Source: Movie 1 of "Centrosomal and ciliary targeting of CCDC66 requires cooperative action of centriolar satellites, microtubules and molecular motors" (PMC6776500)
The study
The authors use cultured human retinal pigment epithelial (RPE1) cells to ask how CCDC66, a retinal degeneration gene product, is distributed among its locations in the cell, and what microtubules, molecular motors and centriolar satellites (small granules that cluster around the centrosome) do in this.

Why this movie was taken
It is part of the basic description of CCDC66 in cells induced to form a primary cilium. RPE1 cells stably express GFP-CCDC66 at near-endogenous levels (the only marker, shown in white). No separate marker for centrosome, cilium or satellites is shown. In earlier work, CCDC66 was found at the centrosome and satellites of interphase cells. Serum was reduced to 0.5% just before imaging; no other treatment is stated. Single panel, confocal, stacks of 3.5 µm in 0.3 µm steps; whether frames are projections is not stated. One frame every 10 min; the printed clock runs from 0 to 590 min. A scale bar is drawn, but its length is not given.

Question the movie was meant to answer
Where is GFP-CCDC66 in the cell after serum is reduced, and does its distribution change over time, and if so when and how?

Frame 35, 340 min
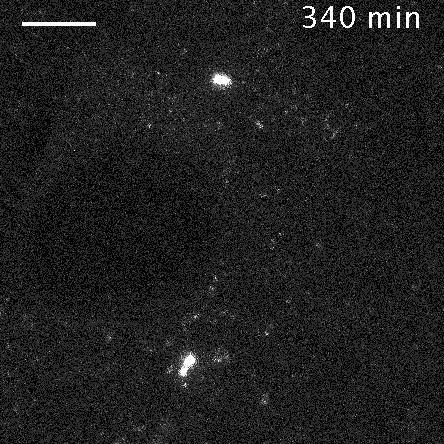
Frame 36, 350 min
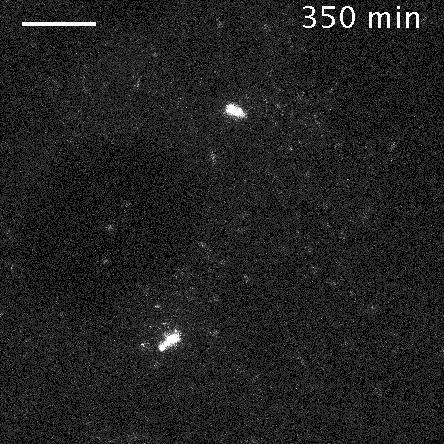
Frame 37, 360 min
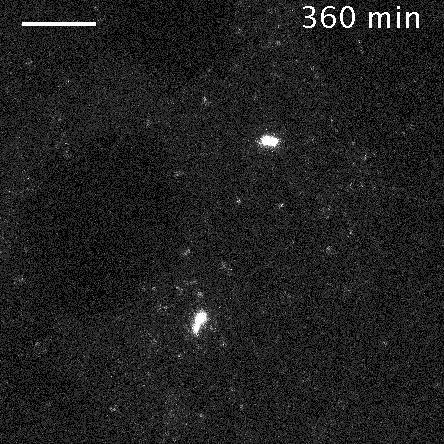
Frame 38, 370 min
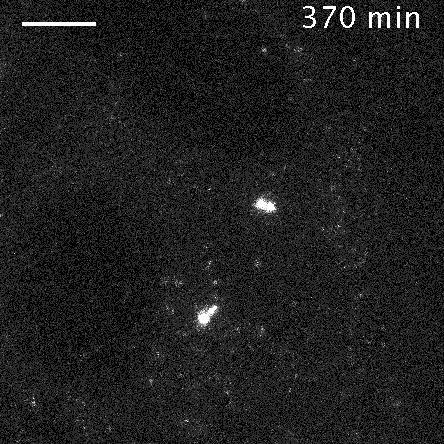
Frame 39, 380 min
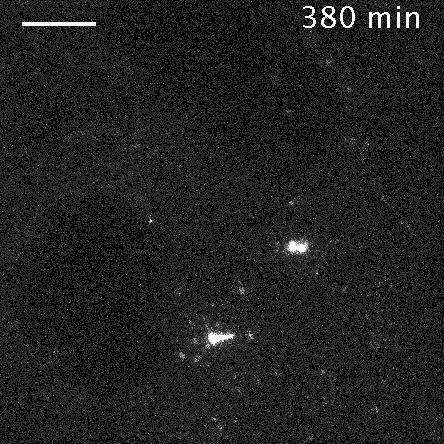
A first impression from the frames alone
CCDC66 extends from the centrosome onto the probable cilium from its earliest visible stage, while the centrosomal pool stays. Seen: the compact focus elongates from 310 min, carries a thin shaft by 400 min and a continuously labelled shaft to 590 min, and the base stays bright throughout. Known: the earlier work in the background placed CCDC66 at the centrosome and satellites of interphase cells. Inference: CCDC66 loads during axoneme assembly rather than onto a finished cilium, and a new site is added rather than the old one exchanged. The base is probably saturated, so a partial loss there would be hidden.

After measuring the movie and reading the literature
CCDC66 appears along the lengthening cilium
In one well-followed cell whose serum was lowered, a glowing protein at the centrosome spread along a thin shaft that lengthened for about three hours, which suggests, but without a second marker does not prove, that the protein is loaded while the cilium is being built.

The test that would settle this is missing. With CCDC66 as the only marker and no serum-fed control, the movie cannot show that the CCDC66 front is the growing axoneme tip. 'From its earliest visible stage' is true by construction.

What was seen is real. Starved RPE1 cells turn a centriole into a basal body and grow a cilium from it. In the main cell the centrosomal focus has no trend in size for five hours. It then elongates, with a fitted start near 320 min and a rate of 0.7-0.8 um per hour, to about 3.3 um by 520 min. A second shaft, top left, lengthens from 450 to 560 min but enters already elongated. A third centrosome shows only a doublet from 310 to 410 min. So 2 of 3 followed centrosomes lengthen, and onset is seen in 1 of 3. The first stage is uncertain: at 310-330 min the shape fits two centrioles as well as a bud, and the main cell separates securely from the neighbour in the tip measure only at about 400-410 min.

The base is clipped. Its unclipped rim does not fall: 130 before, then 140, 132 and 145. That disfavours a large net loss. It cannot exclude a small loss, or base molecules moving onto the shaft while others replace them.

One measurement goes against a steady-loading reading. Total shaft signal stops rising at about 450 min while the shaft still lengthens, so signal per length falls by about a third. Dilution, tilt, focus and bleaching could each explain it, and the movie does not separate them. I have withdrawn constant density and lowered my confidence.

Loading during elongation remains the best account, about 70%. The paper's evidence helps indirectly: after 48 h of starvation CCDC66 lies on acetylated tubulin, not the membrane, and hardly exchanges in the cilium, whereas about 40% of the basal-body signal recovers. Slow spreading along an existing dark cilium, or tilting of an upright labelled one, stays possible.

None of five other movies opened shows cilia, so there is no independent repeat. The paper cites Movie 1 for this ciliary localization and proposes a structural axoneme role; Fig 5, S4 and S5 do not plot the time course. Later work places CCDC66 on the axoneme and finds it needed for elongation, not initiation. The main result is thus the movie's reported purpose. Only modest kinetic detail, mostly from one cell, is left.

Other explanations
1) CCDC66 spreads late along an existing dark cilium, about 17%. For: no axoneme marker; shaft signal levels off before length does. Against: the front advances roughly linearly over about 200 min in one cell, and a second shaft also lengthens; the little-exchanging ciliary pool (48 h cilia) suits loading at assembly, indirectly.
2) A labelled cilium already present, upright, merely tilts into view, about 10%. For: the stub is brightest and thickest at 340-390 min, the shaft then thins and dims, and total shaft signal is constant from 450 min, all as tilting would give; stack only 3.5 um. Against: length rises over about 20 frames while the rod swings in many directions, total shaft signal still rose from about 13,000 (390-400) to about 35,000 (450), partly because more of it cleared the 12-px mask; a second shaft lengthens too.
3) Display or repeated-frame artefact, about 3%. No duplicates; background stable after about 100 min.
Separate issue, 310-330 min only: two centrioles turning or separating instead of a bud, about 50%. The neighbour is an elongated doublet of 20-27 px without a shaft, overlapping the main object then. In the numerical tip measure the neighbour's 13-21 px overlaps the main cell's 13-18 px up to 380 min, so the two separate securely only from about 400-410 min.

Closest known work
Nearest opened: PMC6776500 (source, passages): same movie and claim that CCDC66 reaches the cilium after starvation, with an axonemal, stable pool. Left as new: only onset and rate in one cell, lengthening in a second, and the unreduced base rim.
PMC12324684 (opened, passages): endogenous CCDC66 on axoneme and basal body of IMCD3 cells; needed for elongation, not initiation; live imaging used a membrane marker with depletion. Differs: CCDC66 itself not followed in a growing cilium in the passages read.
PMC12170345 (opened, one passage): CCDC66 with ciliary tip proteins on microtubules in vitro. Differs: no growing cilium in that passage.
PMC9333452 (opened, passages): CCDC66 in division; cites the ciliary work.
PMC5399785 (Conkar 2017): tried, not in the open collection, not read; the source cites it for ciliary localization on starvation, so an earlier time course cannot be excluded.

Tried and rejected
Constant CCDC66 per length: rejected in the one cell measured, since signal per length falls about a third. Base loss: no fall in the unclipped rim, though scatter would hide a small change and satellites add to the rim. Satellite loss: counts flat. Two growth phases: slope 0.14 at 310-390 against 0.19 px/min at 400-530, confounded by base glare, doublet and tilt. Neighbour control by tracking: valid to 380 min only; the tracker then lost it, so its reported slope is discarded and a check object sizes are used. Bleaching check from satellite peaks: medians 62-73 without trend, but a fixed brightness window selects the peaks, so it is insensitive. The a check 'halo' count includes the shaft and is discarded.

